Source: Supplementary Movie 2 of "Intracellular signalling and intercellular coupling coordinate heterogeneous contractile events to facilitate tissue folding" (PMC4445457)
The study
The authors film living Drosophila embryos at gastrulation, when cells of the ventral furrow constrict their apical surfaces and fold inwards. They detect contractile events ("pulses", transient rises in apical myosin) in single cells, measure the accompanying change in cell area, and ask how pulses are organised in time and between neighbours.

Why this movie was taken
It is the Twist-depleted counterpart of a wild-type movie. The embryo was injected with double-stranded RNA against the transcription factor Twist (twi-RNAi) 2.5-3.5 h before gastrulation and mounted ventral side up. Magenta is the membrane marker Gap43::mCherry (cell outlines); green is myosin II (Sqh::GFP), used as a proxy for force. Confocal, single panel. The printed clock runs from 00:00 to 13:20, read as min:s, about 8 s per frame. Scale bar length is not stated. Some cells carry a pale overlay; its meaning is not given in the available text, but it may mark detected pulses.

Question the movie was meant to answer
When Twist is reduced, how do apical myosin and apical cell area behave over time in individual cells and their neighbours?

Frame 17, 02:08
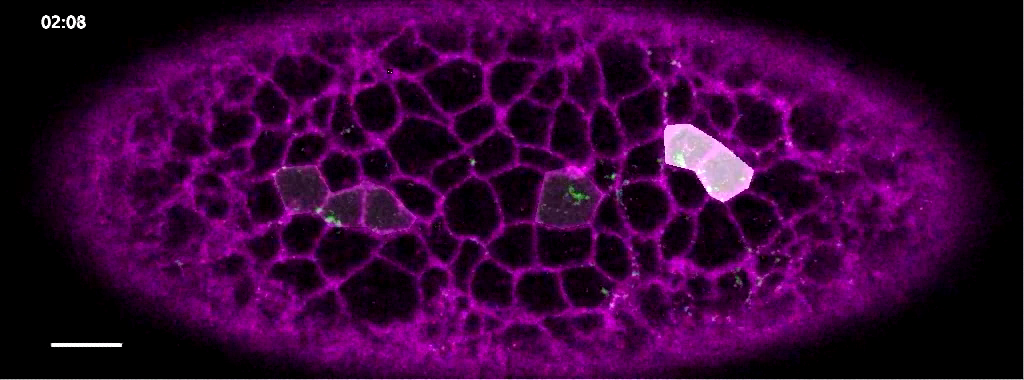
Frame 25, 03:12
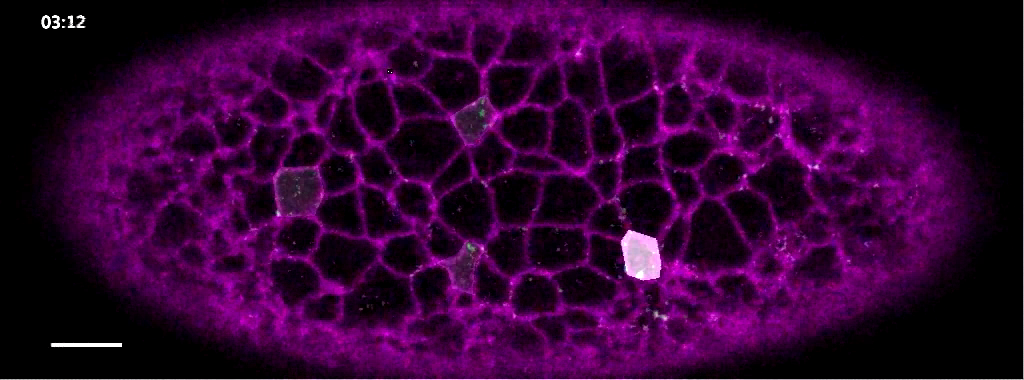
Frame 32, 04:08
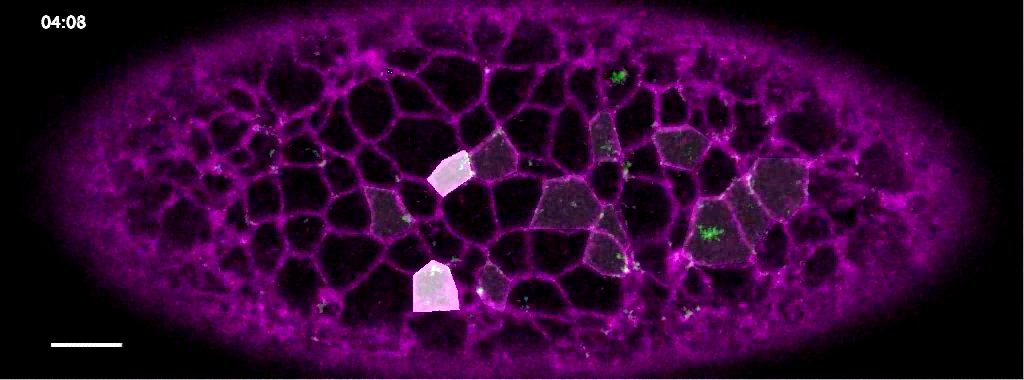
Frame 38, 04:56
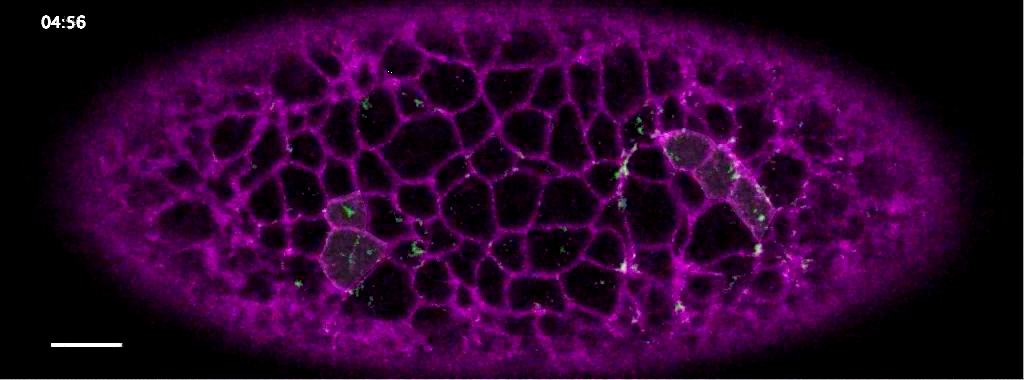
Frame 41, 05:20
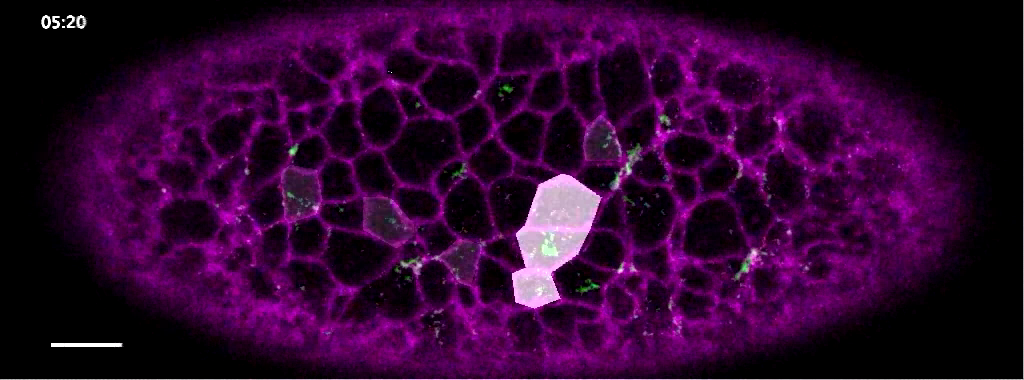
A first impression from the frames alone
Retained pulses tend to occur in touching pairs or trios. Seen: although strongly filled cells are few at any time, they touch each other at 02:08, 05:20-05:36, 07:04-07:12, 07:36-08:08, 08:56, 10:16-11:12 and 11:20. The notes test whether pulse timing is shared between neighbours, but not whether the outcome is. Inference: retention may be cooperative, with a cell keeping its gain when the neighbour that would pull it open is also contracting. If so, Twist loss may fail tissue folding partly because too few cells are simultaneously in the holding state. A shared local patch of higher residual Twist would give the same pattern, and large or repeated cells could inflate it. The members of a pair need not shrink equally: at 10:16-11:12 the lower cell hardly shrank.

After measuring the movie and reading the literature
Touching retained pulses: real, but near chance
In one Twist-depleted fly embryo, cells that keep the shrinkage from a contraction pulse do sometimes touch each other, but not clearly more often than if pulse outcomes were dealt out at random among the pulses seen.

First, what could not be shown. The claim needs touching retained pulses to exceed an outcome shuffle; in the Twist-depleted movie they do not (9 of 142 touching pairs, 6.3 expected, p=0.17). The Twist-reporter test and pooling over more Twist-depleted embryos cannot be run here.

When a furrow cell pulses it may keep its smaller apex or relax. The first reader saw retaining cells touching and suggested that neighbours help each other hold on. The sightings are real. I followed 31 strong and 115 faint overlay pulses. Strong fill does go with retention: later area was 0.77 of the earlier area, against 0.96 for faint fill, though 38% of faint pulses also ended smaller. Nine strong pairs touched while overlapping in time, at nearly all the clock times listed; 08:56 overlaps for one frame and was added by eye.

Changing time bins, position strata, timing windows or shuffling within cells leaves the excess non-significant. Two cell pairs supply four of the nine. Retaining and other pulses had equally many touching active neighbours, 1.97 and 1.94.

Several measurements go against a pure-chance reading. All ratios exceed one, one of six distance variants reached p=0.035, and weak coupling would be detected only 35% of the time, strong coupling 94%. The wild-type movie shows an excess, 107 of 335 pairs against 81 (p=0.001), which shrinks to 107 against 95 (p=0.05) when position along the body is controlled.

The source paper already holds the biology. Over five embryos per genotype, ratcheted pulses have more neighbouring pulses than a spatial randomisation, in wild type and similarly in twi-RNAi. Its Discussion proposes that clustered neighbours act as a temporary "corset", specifically to explain retained pulses in twi-RNAi, and its model figure draws two touching ratcheted cells constricting cooperatively. It also reports that neighbours mostly slow constriction in twi-RNAi. What I did not find is a ratcheted-beside-ratcheted count. A later wild-type study describes correlated chains of strongly constricted cells, attributed to tensile feedback (PMC8284804).

I conclude that this one embryo mostly shows what chance gives in a crowded band of pulsing cells (about 0.65, inferred). Weak sharing of outcome remains open; its cause, mechanical or through residual Twist, is untested.

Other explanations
1. Weak cooperation in retention (a contracting neighbour prevents re-opening). For: wild-type excess; pooled neighbour enrichment and "corset" proposal in the paper. Against: no neighbour enrichment around retained pulses here, p=0.17; the paper finds neighbours slow constriction in twi-RNAi. About 0.2. Needs all five twi-RNAi embryos; cannot be run here.

2. Shared local patch (residual Twist, position, stage). For: AP stratification removes about half of the wild-type excess. Against: in the Twist-depleted movie there is little excess, and retained pulses do not recur in particular cells beyond chance (sum of squares 65, null 58, range 47-73). The Twist test cannot be run without a reporter. About 0.1.

3. Repeated cells. Two cell pairs give 4 of 9 SS pairs, so any excess rests on few cells. Contributory, about 0.05 alone.

4. Overlay or segmentation artefact. Membranes separate the members of most pairs inspected; no repeated frames (consecutive-frame difference 8.2-12.0). Faint-pulse fragments and merges add noise to the null. Unlikely for the pairs themselves.

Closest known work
Nearest, opened: PMC4445457 (source). Same: neighbour enrichment around ratcheted pulses in both genotypes, and the corset idea. Differs: counts neighbours of any class and moves pulse places rather than classes. Left as new: only the class-by-class pair count, which is not significant in the Twist-depleted movie.

PMC8284804 (opened in part): wild-type furrow; strongly constricted cells, typically ratcheted, form chains not explained by random or merely neighbour-correlated constriction; tensile feedback proposed. Differs: minor-axis threshold, not pulse class; no Twist depletion in the passages I read.

PMC7403717 (abstract opening only): beta-H-spectrin and ratcheting; no neighbour-outcome test mentioned there.

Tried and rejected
Splitting touching fills inside the overlay mask alone over-split cells; treating the overlay as alpha blending gave false internal edges; it behaves as an added offset, so red/blue minus green was used. A first full script returned nothing. Grouping pulses into cells by 22 px linkage chained neighbours together, so its cell-level shuffle (9 against 8.3) is not relied on; seeded tracking replaced it. Wild-type faint fills overlap background at the periphery, so they were detected as steps above each cell's own baseline; their count (96, against 70 strong) is therefore less certain.

